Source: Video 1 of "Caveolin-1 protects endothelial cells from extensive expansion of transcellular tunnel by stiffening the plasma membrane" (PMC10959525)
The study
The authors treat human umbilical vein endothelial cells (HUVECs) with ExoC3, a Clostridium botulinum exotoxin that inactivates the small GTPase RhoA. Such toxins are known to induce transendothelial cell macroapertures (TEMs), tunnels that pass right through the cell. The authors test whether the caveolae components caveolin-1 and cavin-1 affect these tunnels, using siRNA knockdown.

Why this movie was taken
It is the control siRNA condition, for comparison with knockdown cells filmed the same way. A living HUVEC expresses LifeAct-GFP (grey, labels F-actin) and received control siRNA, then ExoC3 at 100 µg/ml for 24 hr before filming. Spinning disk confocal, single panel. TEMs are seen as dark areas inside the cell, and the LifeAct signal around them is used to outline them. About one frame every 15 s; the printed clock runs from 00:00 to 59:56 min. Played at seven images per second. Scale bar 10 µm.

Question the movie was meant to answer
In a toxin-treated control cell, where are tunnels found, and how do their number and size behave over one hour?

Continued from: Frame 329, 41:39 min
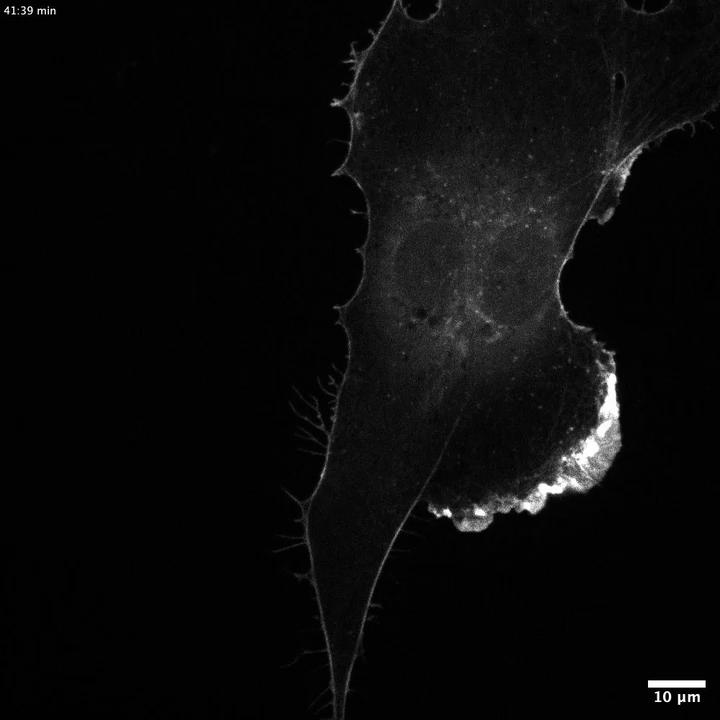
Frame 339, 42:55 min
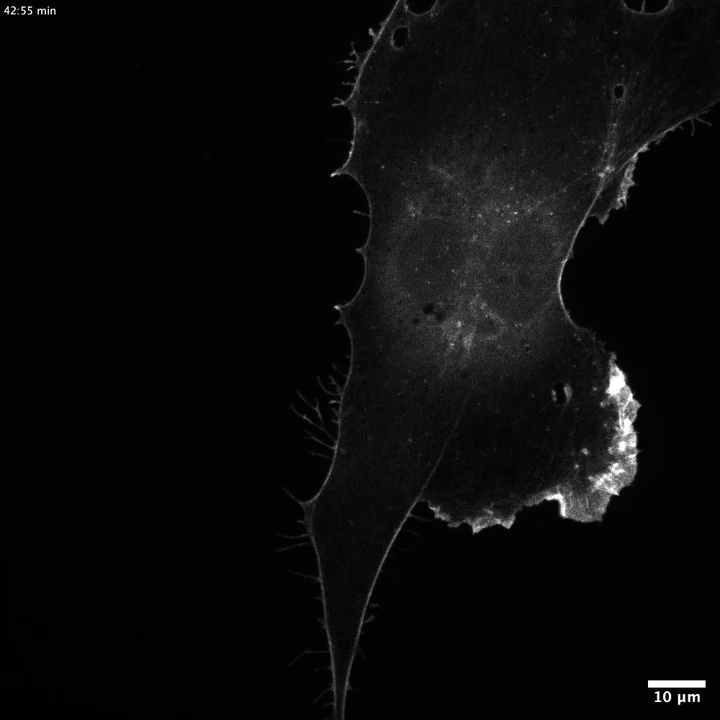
The cell opens and begins repairing another tunnel in the thin sheet behind the ruffle, several micrometres from its front. A nearly rimless hole of about 3 µm is visible by 42:09, F-actin rings it by 42:40, and at 42:55 caps bulge in from both sides, thicker toward the ruffle, leaving only a narrow slit. This again places actin assembly after opening. Branched-actin regulators may be more abundant toward the ruffle, but assembly is not confined to that side. A much smaller hole beside it, already actin-rimmed at 42:09, is filled by 42:25.

In the upper lobe, a tunnel of about 3 by 4 µm opens between 42:25 and 42:40 just inside the spiked margin and is actin-edged at 42:55, so sites far apart perforate within about 15 s of each other. A shared rise in tension is possible. The tunnel beside the fibre shrinks to about 2 µm, while an actin strand spans the one cut off by the field edge, perhaps partitioning it.

The ruffle's outer corner advances about 5 µm, but its tail-side end folds, refans and dims.

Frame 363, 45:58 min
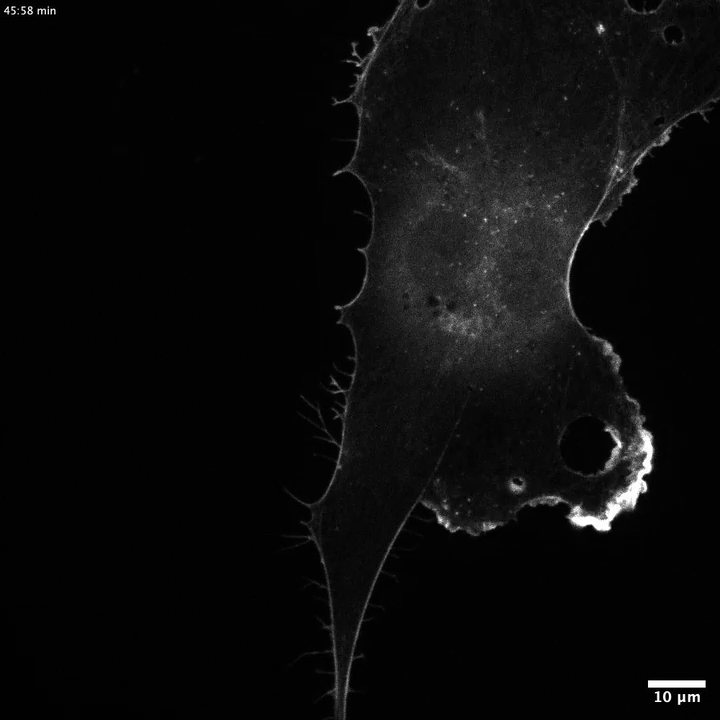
The cell now opens its largest tunnel since the opening giant, in the thin sheet just behind the ruffle. Nothing is visible there at 45:12, yet at 45:27 a nearly rimless hole of about 7-8 µm has formed, and at 45:58 it measures about 10 µm. The sheet there had stayed uniformly dim for about two minutes, so perforation looks like a sudden failure rather than the end of a visible gradual actin loss. F-actin then lines it, thickly only toward the ruffle, which fits seeding by ruffle-associated actin regulators. Tension probably outruns rim assembly at first. The ruffle's nucleus-side flank was losing F-actin beforehand, a link by timing only.

Smaller holes in this sheet repair themselves. The two-sided cap on the first tunnel shifts until, by 43:56, actin fills it mainly from the side away from the ruffle; it is gone by 44:27, so caps need not face the ruffle. A rimless one of about 4 µm, open by 43:56, is ringed by 44:27 and narrows to about 1.5 µm with a bright cap.

In the upper lobe, the tunnel inside the spiked margin and the one beside the fibre seal, while another of about 3 µm opens. The strand across the field-edge tunnel is no longer obvious, so lasting partition looks unlikely.

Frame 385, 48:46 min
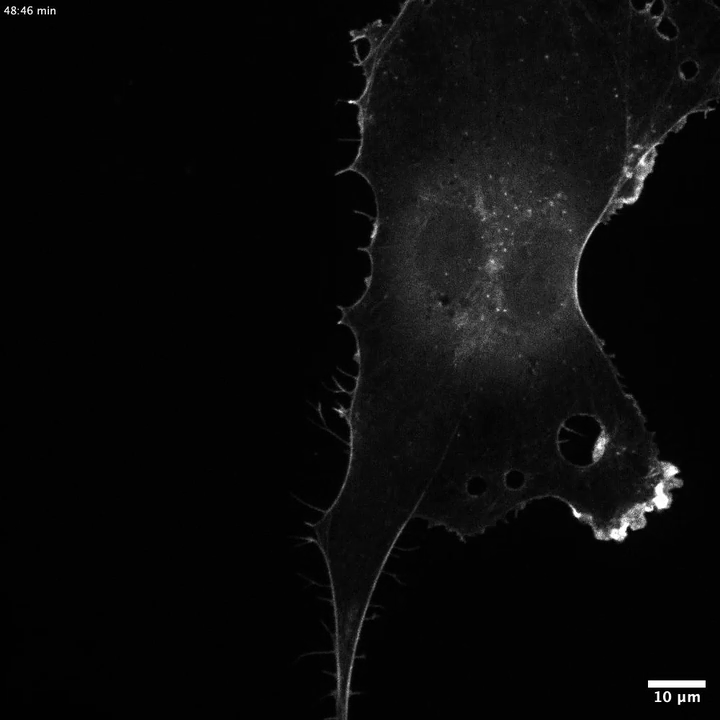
The cell begins closing its largest recent tunnel, then stalls. By 46:28 the one-sided F-actin cap expands into a sheet that narrows the gap from about 10 to 7 µm in 30 s. By 47:14 most of it has disassembled, and the opening settles near 8–9 µm with a thin ring. A compact cap rebuilds on the same side by 48:46. Closure of a large tunnel may therefore need repeated actin bursts, with tension holding or reversing progress between them. Thin actin spikes reach inward from the opposite rim without bridging it.

The capped small tunnel seals by 46:28, but a roughly 3 µm hole reappears at nearly the same spot by 48:15, and another opens beside it by 48:46. This supports the idea that healed sheet stays fusion-prone; the adjacent ruffle lost its F-actin beforehand.

In the upper lobe, tunnels of about 3–4 µm become more numerous, while actin surges into the upper concave-edge ruffle. The lower ruffle contracts to its outer corner, which advances about 5 µm.

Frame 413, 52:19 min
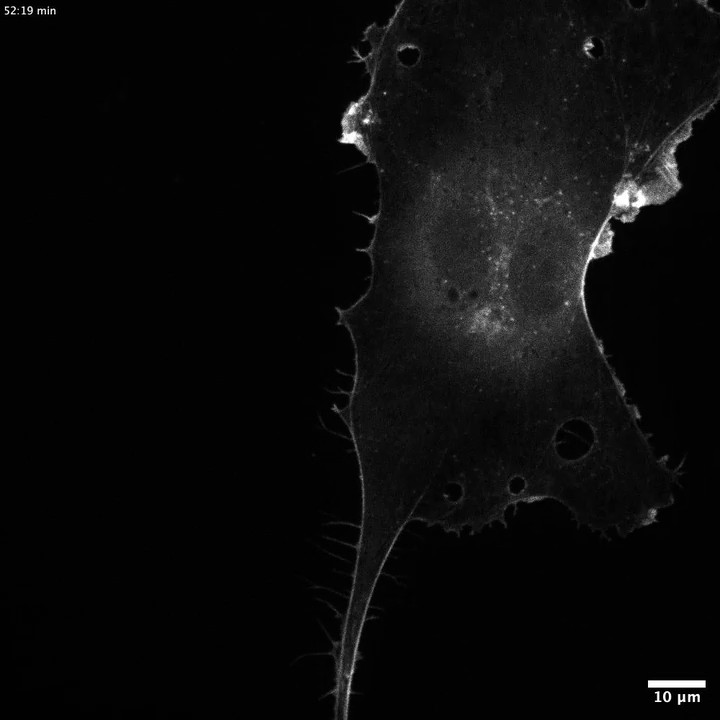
The cell fails to close its large tunnel a second time: the rebuilt F-actin cap shrinks from 49:16 and is gone by 51:03, yet the opening narrows only from about 8.5 to 7 µm. A cap is therefore not sufficient for closure; a thin ring and slowly changing tension may account for the modest shrinkage. The neighbouring ruffle loses its actin over the same minutes, which fits a shared, locally limited supply of branched-actin regulators.

Smaller tunnels turn over. The tail-side one of the lower pair narrows by 51:33, and a separate opening then appears about 5 µm further tailward. In the upper lobe, the earlier cluster largely seals, while one tunnel opens by 50:32 and another by 51:33; both are actin-capped at 52:19, again after opening.

Protrusive activity moves to the upper lobe: the concave-edge ruffle extends toward the nuclei and fans out, and a new ruffle surges on the opposite margin. Near the tail, the pointed corner retracts about 7 µm late in the interval, probably after losing adhesion.

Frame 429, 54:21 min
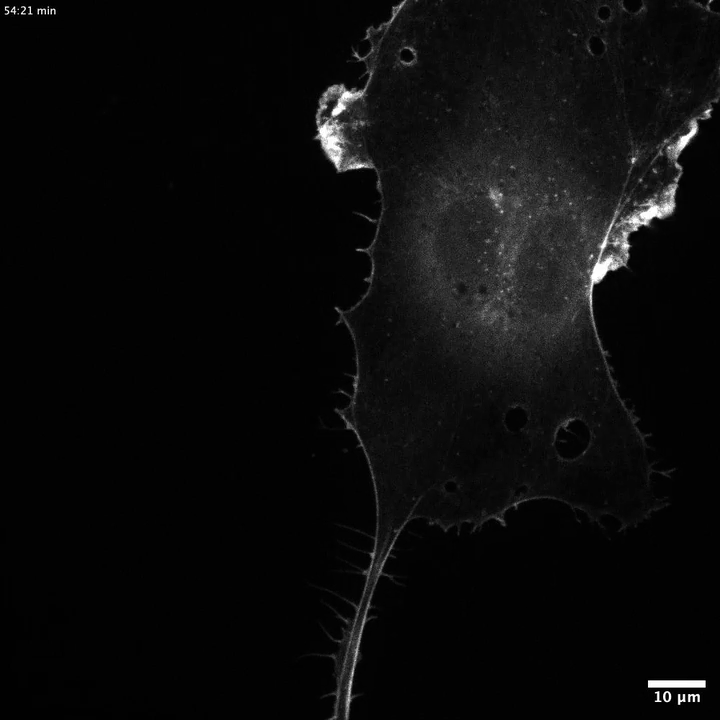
The cell redistributes its tunnels in the lower sheet: a nearly rimless hole of about 4 µm opens between 53:50 and 54:21, nearer the nuclei than the others. Over the same half minute the two lower tunnels shrink from about 3 µm to roughly 2 µm and a narrow slit. A new opening may relieve local tension and let its neighbours close, though this is a single coincidence. The large tunnel stays near 6–7 µm with only a thin rim.

In the upper lobe, capped tunnels have opposite fates. One narrows from about 4 to 3 µm as its ring thickens, while the other loses its cap and its gap reopens, so repair can also abort in small tunnels. A third opens, gains F-actin by 53:20 and is gone by 54:21.

Both upper ruffles expand, one advancing about 4 µm and the other filling its gap toward the nuclei, while the perforated lower margin stays actin-poor. The tail root narrows from about 7 to 4 µm, leaving retraction fibres.

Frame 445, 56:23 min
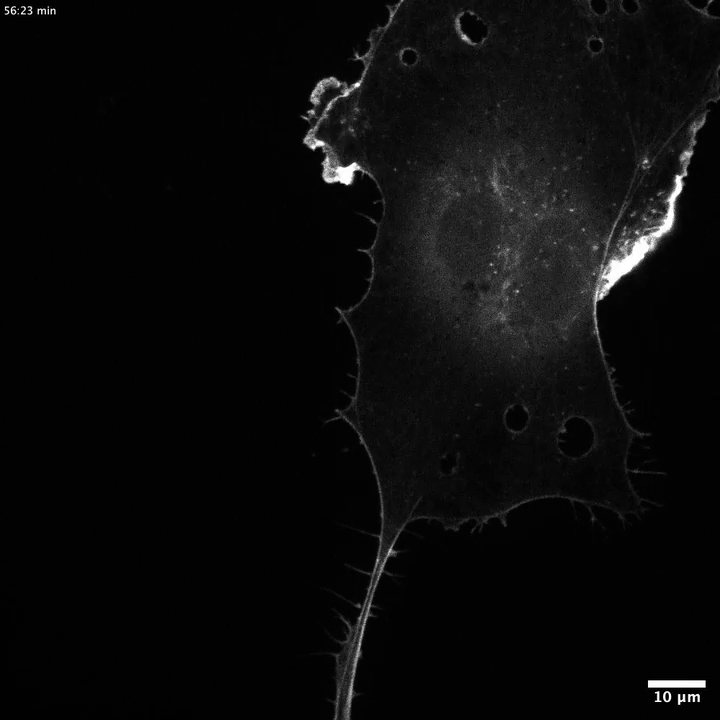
The cell opens a new tunnel in the upper lobe, and its rim machinery begins to hold it without yet closing it. The hole, about 4–5 µm and nearly rimless at 54:36, is widest at 54:51, gains F-actin by 55:07–55:22 and carries a thick one-sided cap by 56:23, when its gap is elongated, about 5 by 3 µm. Widening thus stops about when rim actin appears, although falling tension could also explain it.

The thin sheet behind the concave-edge ruffle behaves differently: a roughly 2 µm opening at 54:51 is ringed at 55:07 and replaced by a bright F-actin spot at 55:22, which then fades, suggesting very rapid repair close to abundant branched actin.

In the lower sheet, the slit and the 2 µm tunnel seal by about 55:37, but a ragged opening of about 3 µm forms from 55:07 about 4 µm nearer the nuclei, while the tunnel below the nuclei widens slightly. This weakens the idea that one opening relaxes its neighbours. The large tunnel holds near 6–7 µm as its spikes shorten.

The lower corner retracts 4–5 µm, leaving retraction fibres, while the concave-edge ruffle fans around 55:52 and compacts again.

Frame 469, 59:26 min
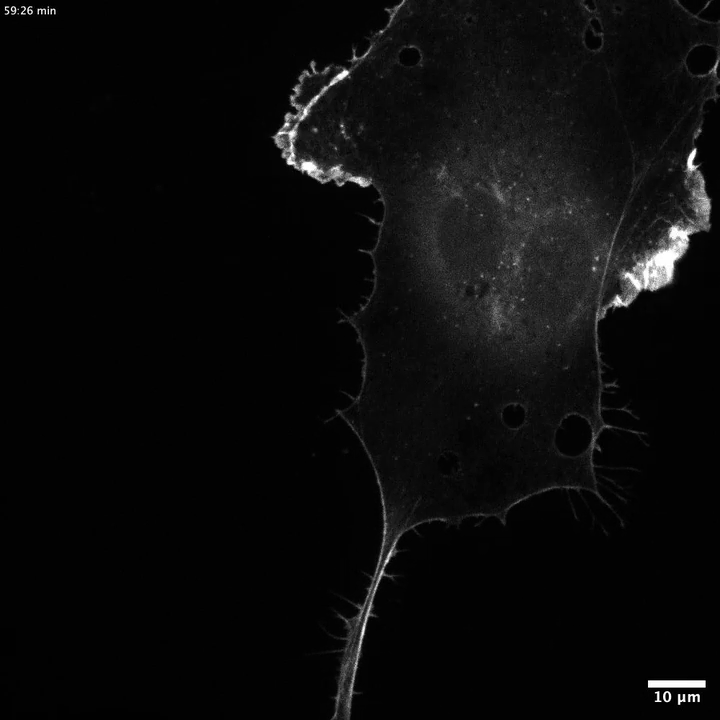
The cell completes one repair while opening another tunnel. In the upper lobe, the F-actin cap spreads across the elongated hole by 56:53, leaves only a bright remnant by 57:54, and is gone by 58:25. A new tunnel of about 5 µm opens near the opposite margin between 57:24 and 57:39, as the adjacent ruffle flank loses actin; by 58:09 it has a rim that stays thin and it hardly widens further. In the sheet behind the other upper ruffle, a hole of about 2 µm appears at 58:40 and is replaced by an F-actin spot at 58:55, again very rapid repair beside a ruffle.

The lower margin retracts about 6–8 µm, leaving retraction fibres and only a narrow actin-lined bridge beside the large tunnel. That tunnel loses its spikes but stays near 7 µm. Rupture to the outside is now plausible, but the bridge holds. The ragged tunnel gains a thick cap at 56:53–57:09, then loses it and widens slightly to about 3 µm without ever closing, so repair can abort here as it did in the large tunnel.

Both upper ruffles advance about 5–6 µm, so the cell is probably shifting membrane upward. Over the hour, its tunnels keep turning over rather than simply accumulating.

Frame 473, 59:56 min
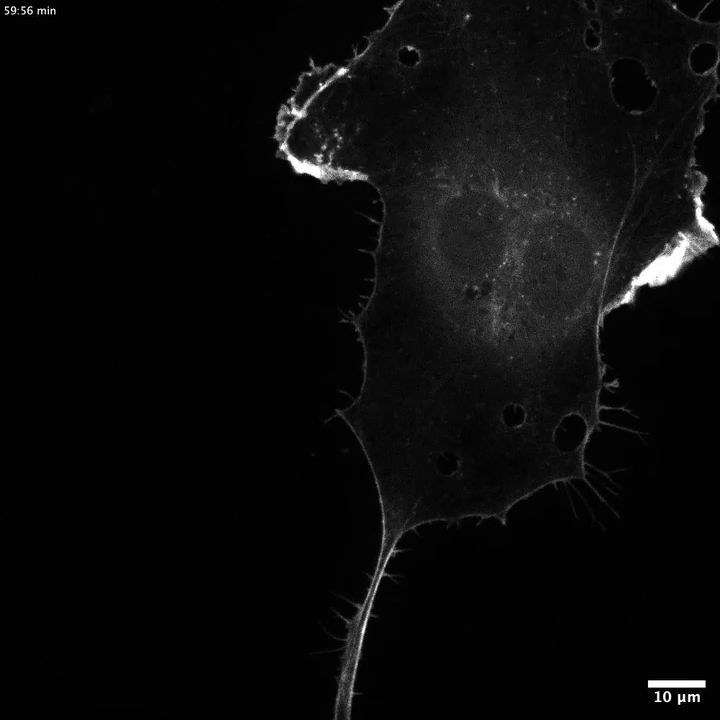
The cell ends the hour by opening one of its largest late tunnels. Nothing is visible in the upper lobe at 59:26, yet a nearly rimless hole of about 7 by 9 µm is there at 59:41. By 59:56 it measures about 8 by 10 µm and carries patchy F-actin, so widening slows sharply after the first burst. Fast opening followed by rim assembly fits tension-driven dewetting, perhaps slowed by falling tension or rising rim resistance.

Elsewhere, the tunnel near the opposite margin gains a small F-actin cap, and the ragged lower one stays open at about 3–4 µm with a thin ring but no cap, so its aborted repair has not resumed. The lower corner retracts another 2–3 µm, yet the bridge holds and the adjacent tunnel narrows to about 6 µm. Both upper ruffles compact into dense bands.

Over the hour, tunnels cluster in thin, often recently ruffled peripheral sheet. Their number fluctuates, from about fifteen to almost none, and most reseal, although large ones can last many minutes.

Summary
RhoA inactivation leaves this endothelial cell with few stress fibres. In other work, such relaxed cells thin until their upper and lower membranes fuse; membrane tension then widens the hole, an actomyosin cable limits it, and Arp2/3-driven extensions close it (PMC5490010). Here the cell starts with a tunnel of about 14 µm and several smaller ones. The largest seals by 09:23, while side lobes perforate and retract. After 15 min, new protrusion leaves sheet in which a row of tunnels opens beside a nucleus. These seal by 32:30, and almost no tunnel remains in view around 35:03. Opening resumes by 35:33 in the upper lobe, then behind the new lower ruffle, where a tunnel reaches about 10 µm at 45:58. Its actin caps form and disassemble without closing it, and it persists at about 6 µm. At 59:41 another large tunnel opens. Small upper-lobe tunnels open, gain a cap and fill, often within 30–60 s, throughout. F-actin usually enriches rims after opening, and often before closure. Protrusion meanwhile moves to the upper lobe as the tail narrows to a strand.

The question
The movie answers this clearly for location and partly for number and size. Tunnels lie mostly in peripheral sheet, often where ruffles have lost actin, though some open beside a nucleus (16:15). Visible number fluctuates: roughly seven at 00:00, about fifteen at 07:37, almost none at 35:03, four or five at 38:51 and roughly nine at 59:56. Most measure 2–5 µm, with maxima of about 14 µm (00:00), 10 µm (45:58) and 8 by 10 µm (59:56). Large tunnels reach most of their width within one or two 15-s frames, whereas closure takes from about 30 s to many minutes. The upper lobe extends beyond the field, so counts are incomplete. One control cell cannot show what caveolin-1 or cavin-1 does.

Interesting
1. F-actin caps are often one-sided, and some face the nearby ruffle (16:00, 45:58, 48:46), but another is two-sided (42:55) and then fills mainly from the side away from the ruffle (43:56). Branched-actin regulators may be supplied locally, without the ruffle fixing the side. I am sure caps can be one-sided but have low confidence in the cause. Imaging the WAVE complex, which marks closing tunnels in other HUVECs (PMC8185649), or MIM with LifeAct, and triggering Rac locally with light, would test it.

2. Tunnels reappear within about 1–2 µm of just-healed sites (15:29, 33:46, 48:15). Healed sheet may stay thin and fusion-prone. I am moderately sure, since cell movement blurs site identity. Thickness mapping by interference or atomic force microscopy, with tracked substrate landmarks, would test it.

3. Distant tunnels close almost together as the lower ruffle expands (31:14–32:30). A cell-wide fall in tension might contribute, although protrusion can also raise tension. My confidence is low, from one episode. A membrane-tension probe such as Flipper-TR, checked with osmotic shifts, plus closure-time correlations across many cells, would test it.

